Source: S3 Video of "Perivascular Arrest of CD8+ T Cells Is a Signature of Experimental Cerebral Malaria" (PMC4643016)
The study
The authors image the meninges of living, anaesthetised mice through thinned skull, to examine where T cells and parasitized red blood cells lie relative to blood vessels, how T cells move, and how this relates to vascular damage.

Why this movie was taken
It is a comparison from a different, non-malaria model of CD8+ T cell-dependent brain disease, encephalitis caused by the virus LCMV. CFP-expressing P14 T cells (blue), whose receptor recognises the LCMV gp33 epitope, were transferred into C57BL/6 mice, which were then infected intracranially with 10^4 PFU LCMV-Armstrong and filmed on day 6. Evans blue injected intravenously labels the blood (red). Single panel; the printed clock (h:min:s) runs from 0 to 57 min 23 s over 49 frames, about 72 s apart. The caption gives a 50 µm scale bar, but none is evident in the first and last frames.

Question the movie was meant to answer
Over about an hour, does the labelled blood stay within the meningeal vessels, and how do the virus-specific T cells move around them?

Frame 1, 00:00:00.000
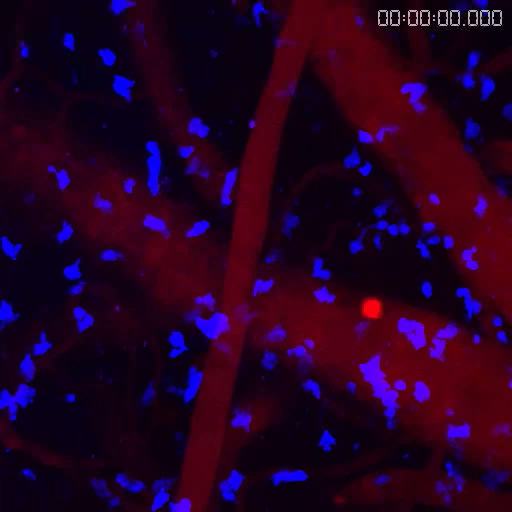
The meninges here are in the effector phase of LCMV infection. Six days after intracranial virus, P14 CD8+ T cells have expanded and populated this tissue, where CFP marks dozens of them, scattered singly and in small clusters. Their receptors recognise gp33 presented on MHC class I by infected cells. In other work on this model, LCMV infects meningeal stromal cells and macrophages, and the CD8+ response, partly through recruited myeloid cells, leads to vascular leakage and fatal seizures around days 6 to 7.

Evans blue binds plasma albumin, so it outlines perfused lumens and would spread into the tissue if endothelial junctions failed. At this moment the barrier looks largely intact: the broad vessels, probably venules, and the straighter, narrower one crossing them, perhaps an arteriole, are filled, while much of the tissue between them stays dark. The broad vessel on the left has hazy borders, which could mean it lies deeper or that some dye has already escaped.

Many T cells lie in the dark tissue, so they have already left the blood; those overlying vessels could be luminal or perivascular. Elongated and lobed shapes suggest crawling, but one frame cannot show movement. The next hour tests whether dye escapes while these cells patrol or arrest.

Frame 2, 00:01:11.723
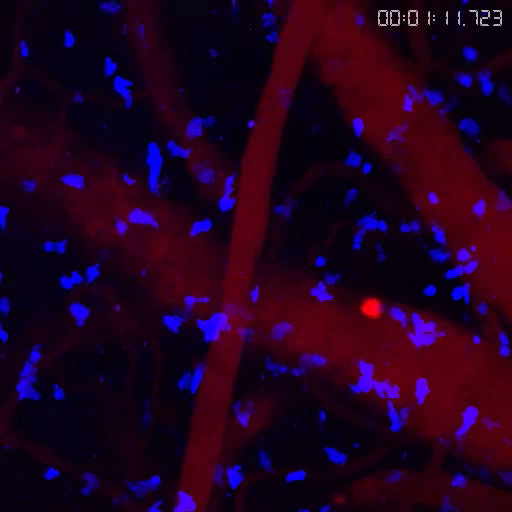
The P14 cells are actively crawling: within 72 seconds many have changed outline and shifted by about a body length. To the left of the narrow vessel, the scattered cells have regrouped and several now look bilobed or stretched, as expected when actin pushes out a new front and myosin squeezes the rear forward. With cells this crowded, some matches between frames are uncertain.

Motility is uneven. The elongated cell beside the upper branch and the large cell or pair against the narrow vessel stay in place while their edges remodel. They may be held by antigen contact, but one interval cannot separate a stop from a pause. Cells overlying the broad vessels also move only short distances, so they are not drifting freely in blood; they are either adherent inside the wall or perivascular.

Evans blue shows no new spread: the tissue gaps remain dark and the hazy left vessel is no hazier, so this early migration occurs without detectable additional leakage.

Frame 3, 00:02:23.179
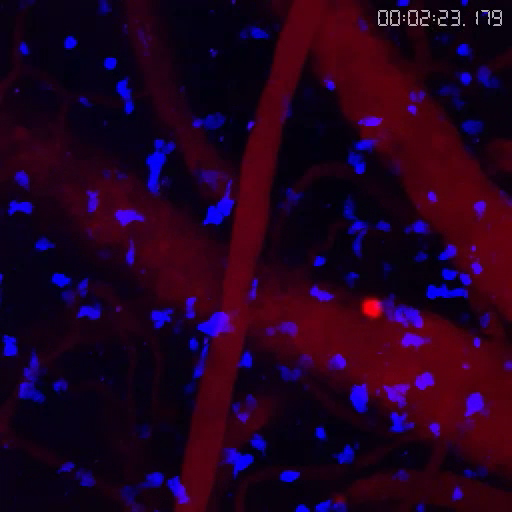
The P14 cells now separate more clearly into movers and stayers. The elongated cell beside the upper branch and the large one against the narrow vessel have held position for a second interval, still reshaping their edges. A stay of over two minutes makes a momentary pause less likely and fits adhesion or gp33 recognition, though no reporter here shows receptor signalling.

Around them, neighbours keep crawling and contacts change: two cells beside the narrow vessel now touch, while the group over the lower broad vessel has loosened into separate cells. Lower on the narrow vessel, a cell appears drawn out thinly along the outer wall, perhaps using it as a track. Two cells at upper left are now compact and round, probably between bouts of polarised movement.

Evans blue remains confined as before. The intensely labelled round body on the lower broad vessel is fixed and not spreading, so it is not behaving like an expanding leak; a dye-laden phagocyte is one possibility.

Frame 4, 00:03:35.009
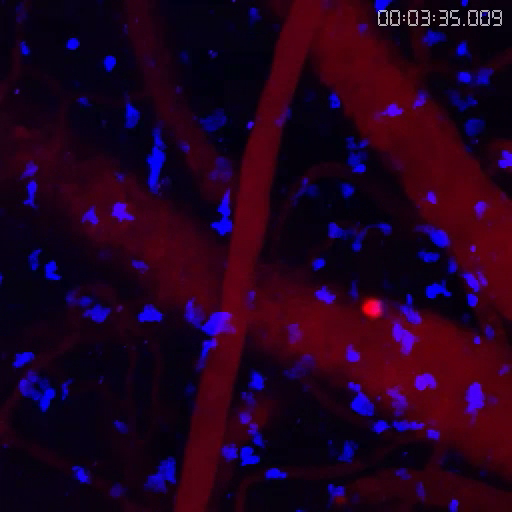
The P14 cells keep searching the tissue, but some now gather around particular sites. At lower left, several cells that were loosely grouped enclose a small dark centre. They may be surrounding an unlabelled infected or antigen-presenting cell, although a chance arrangement of crowded crawlers would look the same.

The elongated cell beside the upper branch and the large cell on the narrow vessel hold position for a third interval, strengthening the case for sustained adhesion. Just below the large cell, the drawn-out cell has shortened and bunched upward along the wall, consistent with crawling on the outer surface. The touching pair remains together but has realigned along the vessel, so their contact outlasts a brief collision.

The two round cells at upper left have barely moved, so my "between bouts" reading is less secure; they could be more durably arrested. Evans blue shows no new spread, so gathering and wall contact are not yet accompanied by visible leakage.

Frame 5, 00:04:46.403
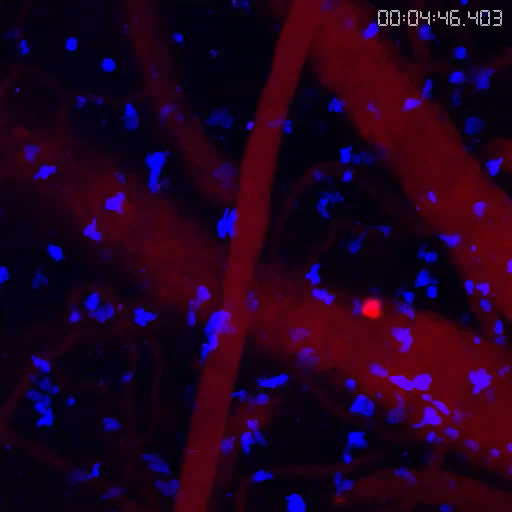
The P14 cells keep redistributing, most clearly along the lower wall of the broad lower vessel. The row that lined its margin has broken up, and a denser group now lies over the vessel edge, including a stretched cell touching the bean-shaped one and a slender cell aligned roughly with the vessel. Crawling from the margin could account for this, but cells could also have entered from another depth or been caught from the blood. This projection cannot separate luminal from perivascular cells.

The lower-left ring has already loosened into a string of cells, which weakens my suggestion that they were surrounding a target; a passing arrangement now looks more likely. By contrast, the elongated cell beside the upper branch, the large cell on the narrow vessel and the two round upper-left cells all hold position again. The touching pair has become more compact, still against the wall.

Evans blue shows no new spread, even beside the new gathering, so local crowding has not visibly opened the vessel over this interval.

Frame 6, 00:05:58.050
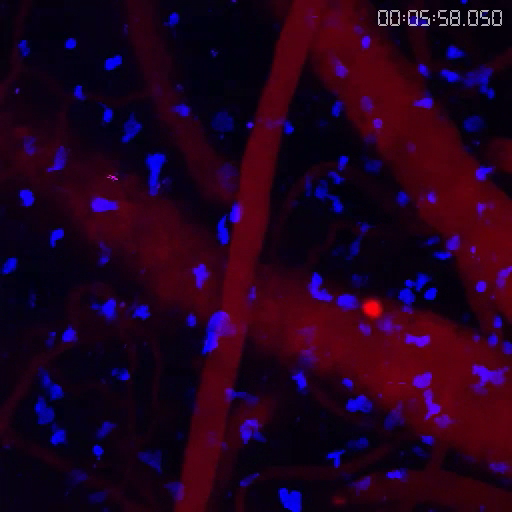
The P14 cells continue to alternate between holding and crawling, and one long-stationary cell now seems to be leaving its stop. Of the two round cells at upper left, one stays compact while the other has elongated with only a slight shift. That suggests renewed polarisation and weakens my idea that both were durably arrested.

The elongated cell beside the upper branch and the large cell on the narrow vessel remain in place. The compact pair against that vessel has opened into two bodies strung along the wall, so contact there is being remodelled rather than fixed. Over the hazy left vessel, a T cell has stretched and shifted by less than its own length, too slow for free flow in blood.

The gathering on the lower vessel has thinned again, so it was transient crowding. Evans blue shows no new spread there; the new speckle over the left vessel appears in both channels and is too small and sharp to indicate leakage.

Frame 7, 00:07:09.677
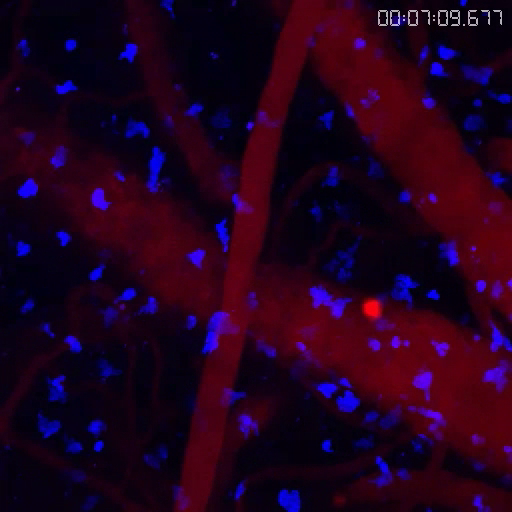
The P14 cell at upper left that had just elongated has now moved by about its own length, while its former partner stays compact in place. This supports polarisation preceding renewed crawling, so at least one of the two was only paused. The elongated cell beside the upper branch and the large cell on the narrow vessel still hold, now for over seven minutes, which favours stable adhesion or gp33 engagement.

The pair along the narrow vessel has come apart: the upper cell now spreads over the vessel, while the lower one stays stretched along the wall. Over the lower broad vessel, one cell remains anchored but has put out a narrow process, and a neighbour has drawn out along the lower margin. Both look like crawling or probing against a surface, though luminal and outer positions remain indistinguishable.

Evans blue shows no new spread, even near these reshaping cells. The speckle over the left vessel has vanished, confirming that it was not leakage.

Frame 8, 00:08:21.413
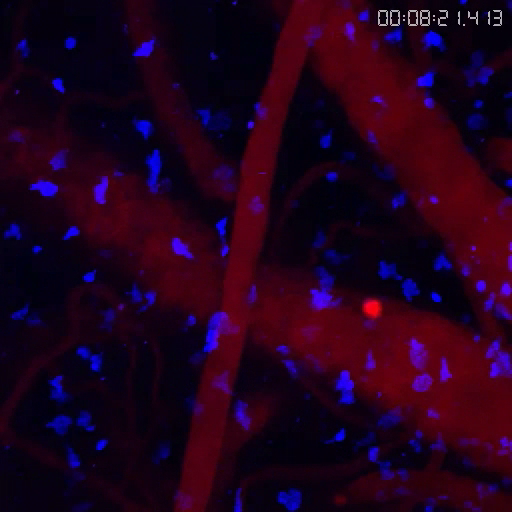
P14 cells over the lower broad vessel are remodelling quickly without clearing from it. The cell with a narrow process has withdrawn it and rounded up in place, so the process was a brief probe or tail. Above it, the small compact cells have given way to three larger or tapered ones, through spreading and polarisation or replacement by neighbours; a 72-second gap cannot say which. The tapered cells lie obliquely across the vessel, which suggests active crawling more than stretching by blood flow, though luminal and outer positions remain unresolved. The cell drawn out along the lower margin is no longer recognisable.

At upper left, one cell has crawled from beside the branch vessel to overlie it, while the round one stays put. The elongated cell beside the upper branch and the large cell on the narrow vessel still hold, now for over eight minutes. Evans blue shows no new spread, so this wall-associated activity still causes no detectable leakage.

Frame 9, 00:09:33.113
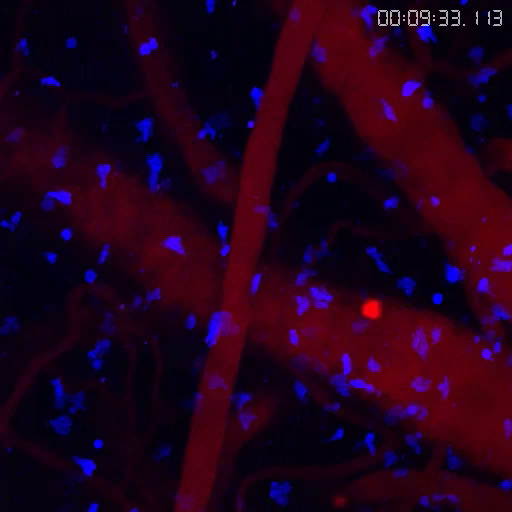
P14 cells along the lower broad vessel are dispersing from several contacts while others hold their ground. The two-lobed body at the lower margin has given way to three separate profiles, one stretched along the vessel edge; it was probably touching cells that crawled apart, with a neighbour joining them. The cluster at the vessel's far right edge has also broken up, leaving small compact cells, and the group on the upper margin has loosened. T-cell contacts here therefore seem mostly brief.

Over the vessel itself, the large cell and the rounded cell below it reshape in place, while the neighbouring tapered cell shifts by less than its length and the other tapered cell shortens. Such slow displacement supports adhesion and crawling, inside or outside the wall. In the adjacent tissue, one lobed cell has become long and thin, whereas a compact neighbour stays put.

The cells beside the upper branch and on the narrow vessel still hold after more than nine minutes. Evans blue shows no new spread, even beside these persistent contacts.

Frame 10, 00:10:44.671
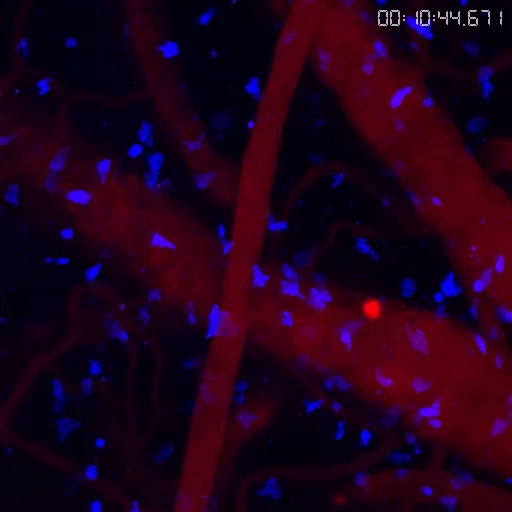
The P14 cell at upper left has now crossed the branch vessel: after approaching and overlying it in earlier frames, it lies at the far edge, extending over dark tissue. If this is the same cell throughout, that path fits crawling over the vessel's outer surface better than movement inside the lumen. Its compact former partner has still not moved.

In the tissue between the broad vessels, the long, thin cell has shifted and shortened, leaving a narrow rear, as expected when myosin contraction retracts the tail behind an advancing front. Two compact neighbours hold position there, so motility differs even within the same small region. Along the lower vessel margin, the stretched profile is no longer identifiable, while two brighter cells now lie close together farther along the edge, another rapid regrouping.

The cells beside the upper branch and on the narrow vessel still hold after almost eleven minutes. Evans blue shows no new spread, including where the upper-left cell crossed, so crawling there has not visibly opened the barrier.

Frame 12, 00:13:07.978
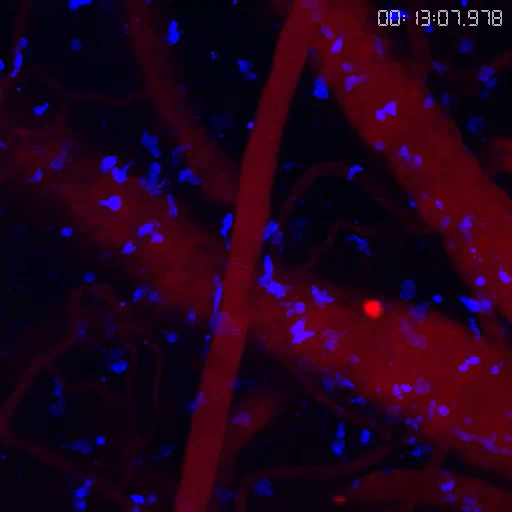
Two minutes on, the bright body that I called one large cell, or a pair, on the narrow vessel has proved to be two P14 cells. The brighter one extended a thin process up the wall, then drew out along it and moved away; its fainter neighbour still overlies the vessel in place. This corrects my reading of a single stable arrest there, and the departing cell seems to use the outer wall as a track.

Over the hazy left vessel, a cell that began in the dark tissue below appears to have crawled obliquely onto the vessel in two similar steps, while another shifted along it and kept a tapered tail. Approach from tissue favours a perivascular position. The cell beside the upper branch still holds, and a formerly round neighbour has polarised and moved up to another cell.

More cells now overlie the broad right vessel; adhesion from blood, crawling or a small focus change could explain this. Evans blue shows no new spread into the dark gaps.

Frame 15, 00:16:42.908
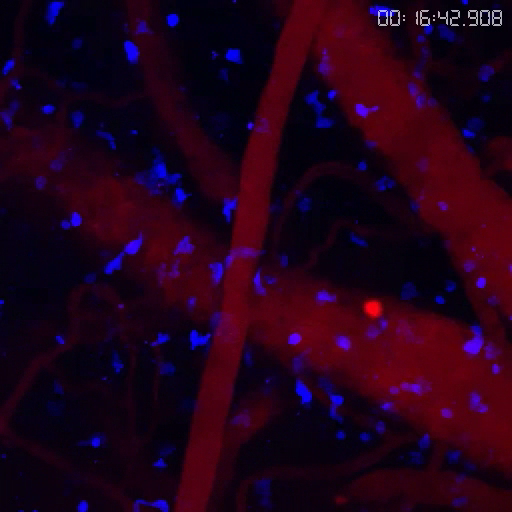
P14 cells are crossing vessels and leaving them without opening the barrier. Several cells that had gathered along one side of the narrow vessel bunched together, then loosened. One cell, probably from that group, extended onto the vessel and now spans its full width as a thin band at right angles to the vessel's long axis. Blood flow would be expected to drag a luminal cell lengthwise, so crawling around the outer wall is more likely.

Over the hazy left vessel, cells have moved stepwise toward its lower margin, where two now lie in line reaching into dark tissue, the upper one trailing a tapered tail. Fewer cells overlie the broad right vessel, so the rise I noted there was temporary, not the start of steady adhesion.

Beside the upper branch, bright cells have converged on the long-held site, perhaps around antigen. The faint body over the narrow vessel still barely changes, so it may not be a T cell at all. Evans blue stays confined, even at the crossing.

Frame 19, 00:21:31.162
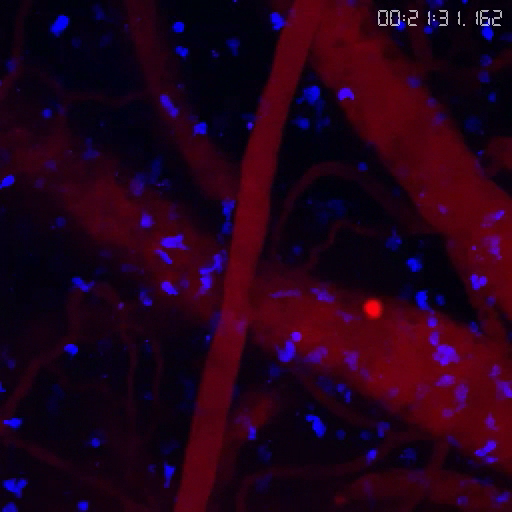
P14 cells are using vessels as crawling surfaces, and the long-held site beside the upper branch proves temporary. Its bright cells have dispersed, leaving only dim bodies, which weakens my suggestion of a lasting antigen stop. One leaver probably reached the branch, overlay it, then continued to its far edge. Another cell crept down the same branch, elongated along its axis, in steps of about a body length or less per interval, far too slow for free flow; whether it lies inside or outside the wall is unclear.

Over the hazy left vessel, a bright cell left its dim, round neighbour and crossed from the lower margin toward the middle with renewed shape changes. The pair in line there separated: one continued into dark tissue toward the looped small vessels, the other stayed near the margin. The band across the narrow vessel disappeared within 72 seconds, so that contact was brief.

Cells have accumulated again over the broad lower-right vessel, by adhesion, crawling or focus change. Evans blue remains confined despite all this traffic.

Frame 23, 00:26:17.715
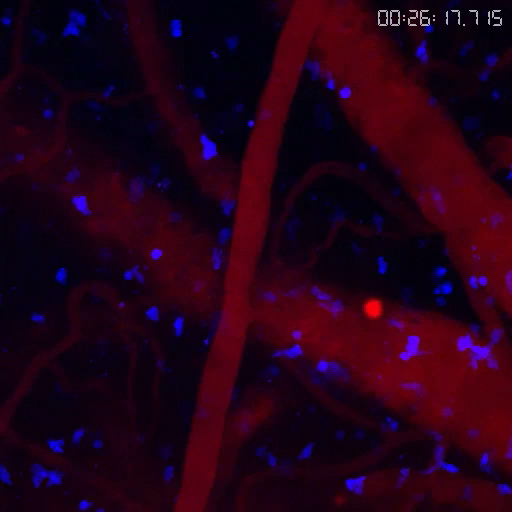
P14 cells are crawling across and along the vessels in different directions, so blood flow is not simply carrying them. Over the broad lower vessel, one group extends a side process and creeps toward the narrow vessel, while its neighbours shift the opposite way and spread into a branched cluster. Another cell probably leaves a stationary round partner and crosses from the lower toward the upper margin. Adhesive crawling explains these paths, although its side of the wall remains unresolved.

On the hazy left vessel, one bright cell travels persistently away from the narrow vessel, about a body length per interval. Another leaves the cluster beside the narrow vessel for dark tissue. Two cells on the upper branch meet and touch for two or three intervals, then part: one continues down the branch, elongated along it, while its dimmer partner stays behind at the vessel's edge. Their contact was a brief encounter, not a lasting pairing.

The lower-right accumulation has thinned, so it was transient. Evans blue still shows no clear escape beside this traffic; the central gaps stay near their starting level, and a very faint rise in the lower-left tissue is too slight and diffuse to interpret.

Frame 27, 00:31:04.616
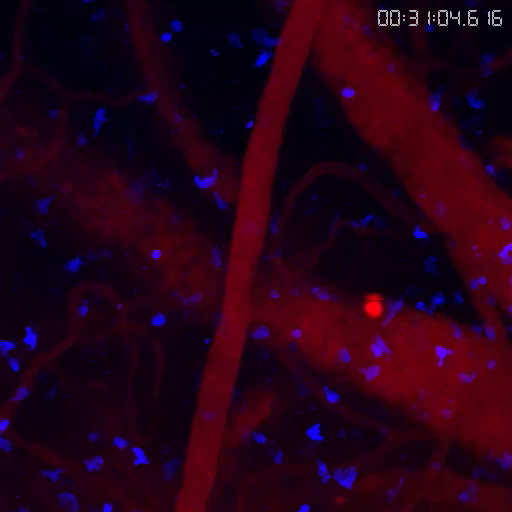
P14 cells are crawling on and off vessels, and individual paths now show sustained direction with turns. The bright cell on the hazy left vessel probably turned from its earlier course, crossed the upper margin in similar steps and now lies in dark tissue. Leaving for tissue fits a perivascular position. Around the small looped vessels, another cell approached from tissue, reached the loop, then rounded and slowed just inside it, perhaps changing from migration to local probing. Several more entered from the field's edge and collected along the loop's long limb, so local numbers rose by movement, without needing division.

On the upper branch, the elongated cell crept on slowly and bent into a crescent over the margin. The tapered cell just below it had been waiting at the branch's end beside the narrow vessel, so these are two neighbours meeting. The branched cluster on the broad lower vessel dispersed into single cells.

Evans blue now gives a first hint of escape. Inside the central loop, between the narrow and broad right vessels, the dark gap has roughly doubled from its low early level, most at the loop's base beside the broad lower vessel. It remains under a fifth as bright as the blood, and fine vessels are still sharp. Slight leakage is possible, but the change is small.

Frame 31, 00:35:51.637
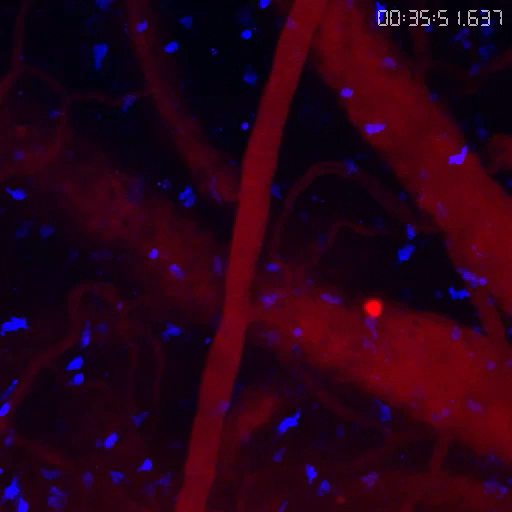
P14 cells are crawling across the width of a vessel from the tissue side, which strengthens the case for perivascular movement. On the broad right vessel, two cells move in parallel: one leaves the far margin and creeps most of the way across, while the other appears to come from the dark tissue beyond and follows onto the vessel. Both advance fastest early, then slow to less than a body length per interval, crosswise to the likely flow.

At the small loop, the cell I thought had settled into local probing probably crossed the loop's limb and crawled into tissue, so its stop was brief. Nearby, a dim body moved inward, brightened and resolved into two cells, probably partners climbing into focus. The crescent cell slid off the upper branch into tissue, then became lobed and nearly stationary. Fewer bright cells overlie the lower vessel, through departure, depth change or fading label.

Evans blue stays confined where these cells cross, but not everywhere. Haze at the central loop has strengthened a little further and reaches inward from the loop's base, where fine vessels join the broad lower vessel's margin. The fine vessels remain sharp, so slow escape of albumin-bound dye there is becoming likelier. No T-cell gathering marks the spot.

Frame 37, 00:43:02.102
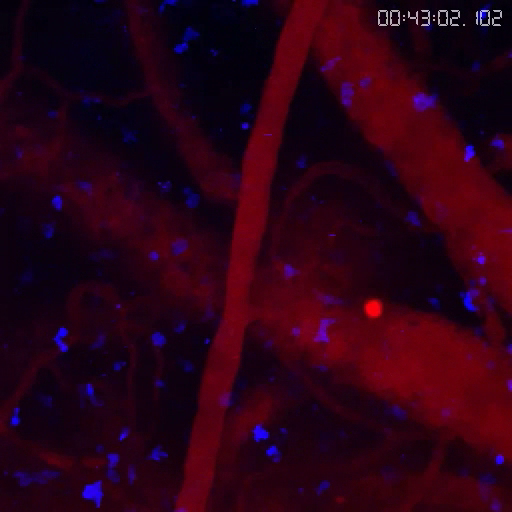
Plasma is now escaping around the central loop. Evans blue there has doubled in about seven minutes to some 40% of the neighbouring venule's brightness, and it spreads outward from the loop's base, where fine vessels meet the broad lower vessel. The haze is burying the loop's inner fine vessel, while vessels elsewhere stay sharp and the upper-left tissue stays dark, so a focus shift alone is unlikely. Failing endothelial junctions are the probable route, though the exact vessel is unresolved. P14 cells do not gather in the haze; one crept slowly to its base. In other work on fatal viral meningitis, synchronous extravasation of myelomonocytic cells disrupts vessels (PMC5131904); such cells are unlabelled here.

On the broad right vessel, the leading crosser reached the near margin and dimmed as it entered the dark tissue, completing a crossing. Its follower rounded up and drifted back toward the far margin. A lobed cell now over that vessel probably came from tissue just beyond.

At the small loop, three cells converged, touched, then spread into dimmer bodies. Another approached quickly, slowed beside the loop's limb and lies two-lobed across its edge. Two others met near the fine branches and stayed together for several intervals before one stretched away.

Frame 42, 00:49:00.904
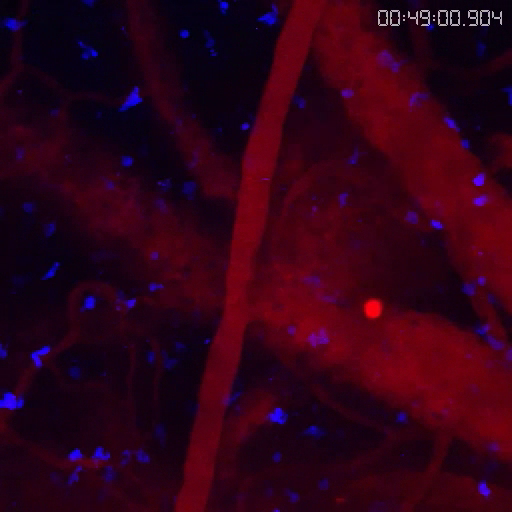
Leakage around the central loop is now unmistakable. Evans blue fills the whole tissue wedge between the narrow, broad right and broad lower vessels, at about 70% of the neighbouring venule's brightness against less than 10% early on. The haze arrived first at the loop's base and last at the wedge's far edge, as dye spreading from a local source should. It is patchy, perhaps because cells and tissue strands exclude or hold dye. The bounding vessels still carry bright blood, and fine vessels at left remain sharp, so the barrier has failed locally. Only a few P14 cells lie in the wedge, fewer than at the start, so a dense T-cell cluster is not needed at the leak itself.

Elsewhere P14 cells follow fine vessels. The two-lobed cell at the small loop crept along the limb in short steps and now lies compact within the loop. A bright cell entered from tissue quickly, then slowed at that limb, where it keeps changing shape, perhaps probing for gp33. Another crept along a fine upper-left branch, becoming wedge-shaped as it polarised. Several cells have lined up on the lowest small vessel. On the broad right vessel, the lobed cell crawled lengthwise, about half a body length per interval, so it is adhesive.

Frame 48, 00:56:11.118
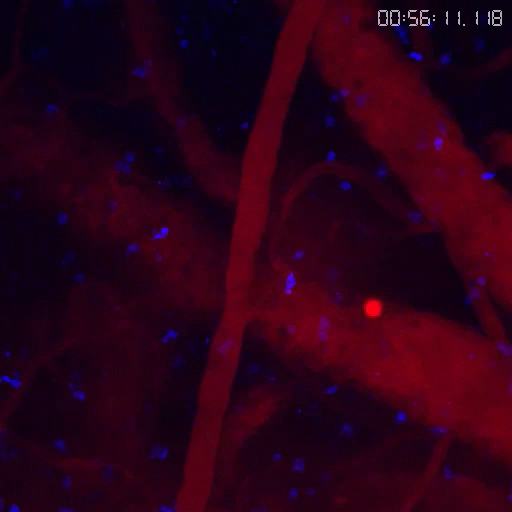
Dye that leaked around the central loop peaked early in this interval and has since partly faded, from about 70% to 40% of the neighbouring venule's brightness. The loop's outer arc stands out again, but the gap stays several-fold brighter than at the start, so the tissue has not returned to its sealed appearance. Clearance, dilution into surrounding fluid or movement out of the imaged depth could each lower the signal. The left-hand fine vessels blur over the same minutes, so the fall cannot be read as repair.

P14 cells keep searching by turns. The bright cell at the small loop's limb crossed that limb within about two minutes and crawled into the tissue inside it. There it reached a dim, nearly stationary body and branched into several arms, as if probing it, before dimming. Contact with an antigen-presenting cell or another T cell is possible. The row on the lowest small vessel broke up within minutes, while the upper-left wedge-shaped cell met a neighbour, then reached the upper branch. At the central loop's base, beside the leak's apparent origin, an elongated cell has held for about four minutes, reshaping in place. It arrived after the leak began, so it did not obviously start it.

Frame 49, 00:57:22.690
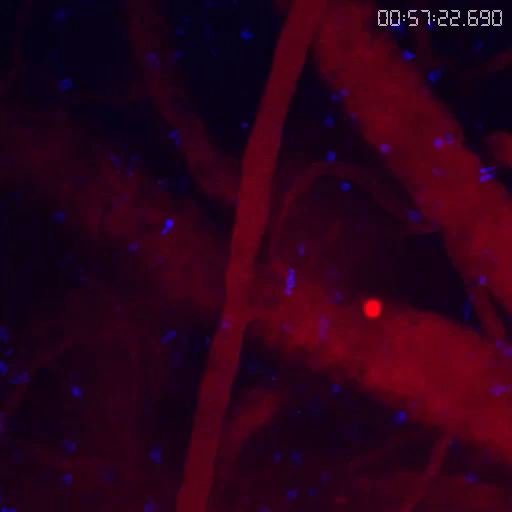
The P14 cells that remain visible still mix crawling with holding, though far fewer show than at the start. On the hazy left vessel, the bright cell shifted by less than its length and changed from a broad, lobed shape to a rounded front with a tapered rear, as expected when it polarises and retracts its tail. The lobed cell in the tissue below it smoothed into a rod without leaving. Two compact cells around the central loop stayed put, and the elongated cell at its base still holds, so antigen contact remains possible there. Fading label and depth change, more than emigration, probably explain the thinning, because even cells that stayed still have dimmed.

Evans blue in the central wedge is essentially unchanged since the last frame: partly faded, yet about six times its early level, while the upper-left gap stays dark. The lower-left tissue is hazier and its fine vessels are blurred, so leakage and defocus cannot be separated there. In this field at day 6, dense, motile virus-specific T cells therefore coexist with one clear local leak, not with a barrier that stays intact or fails everywhere. The T cells did not crowd at that leak, and the movie cannot show what opened it.

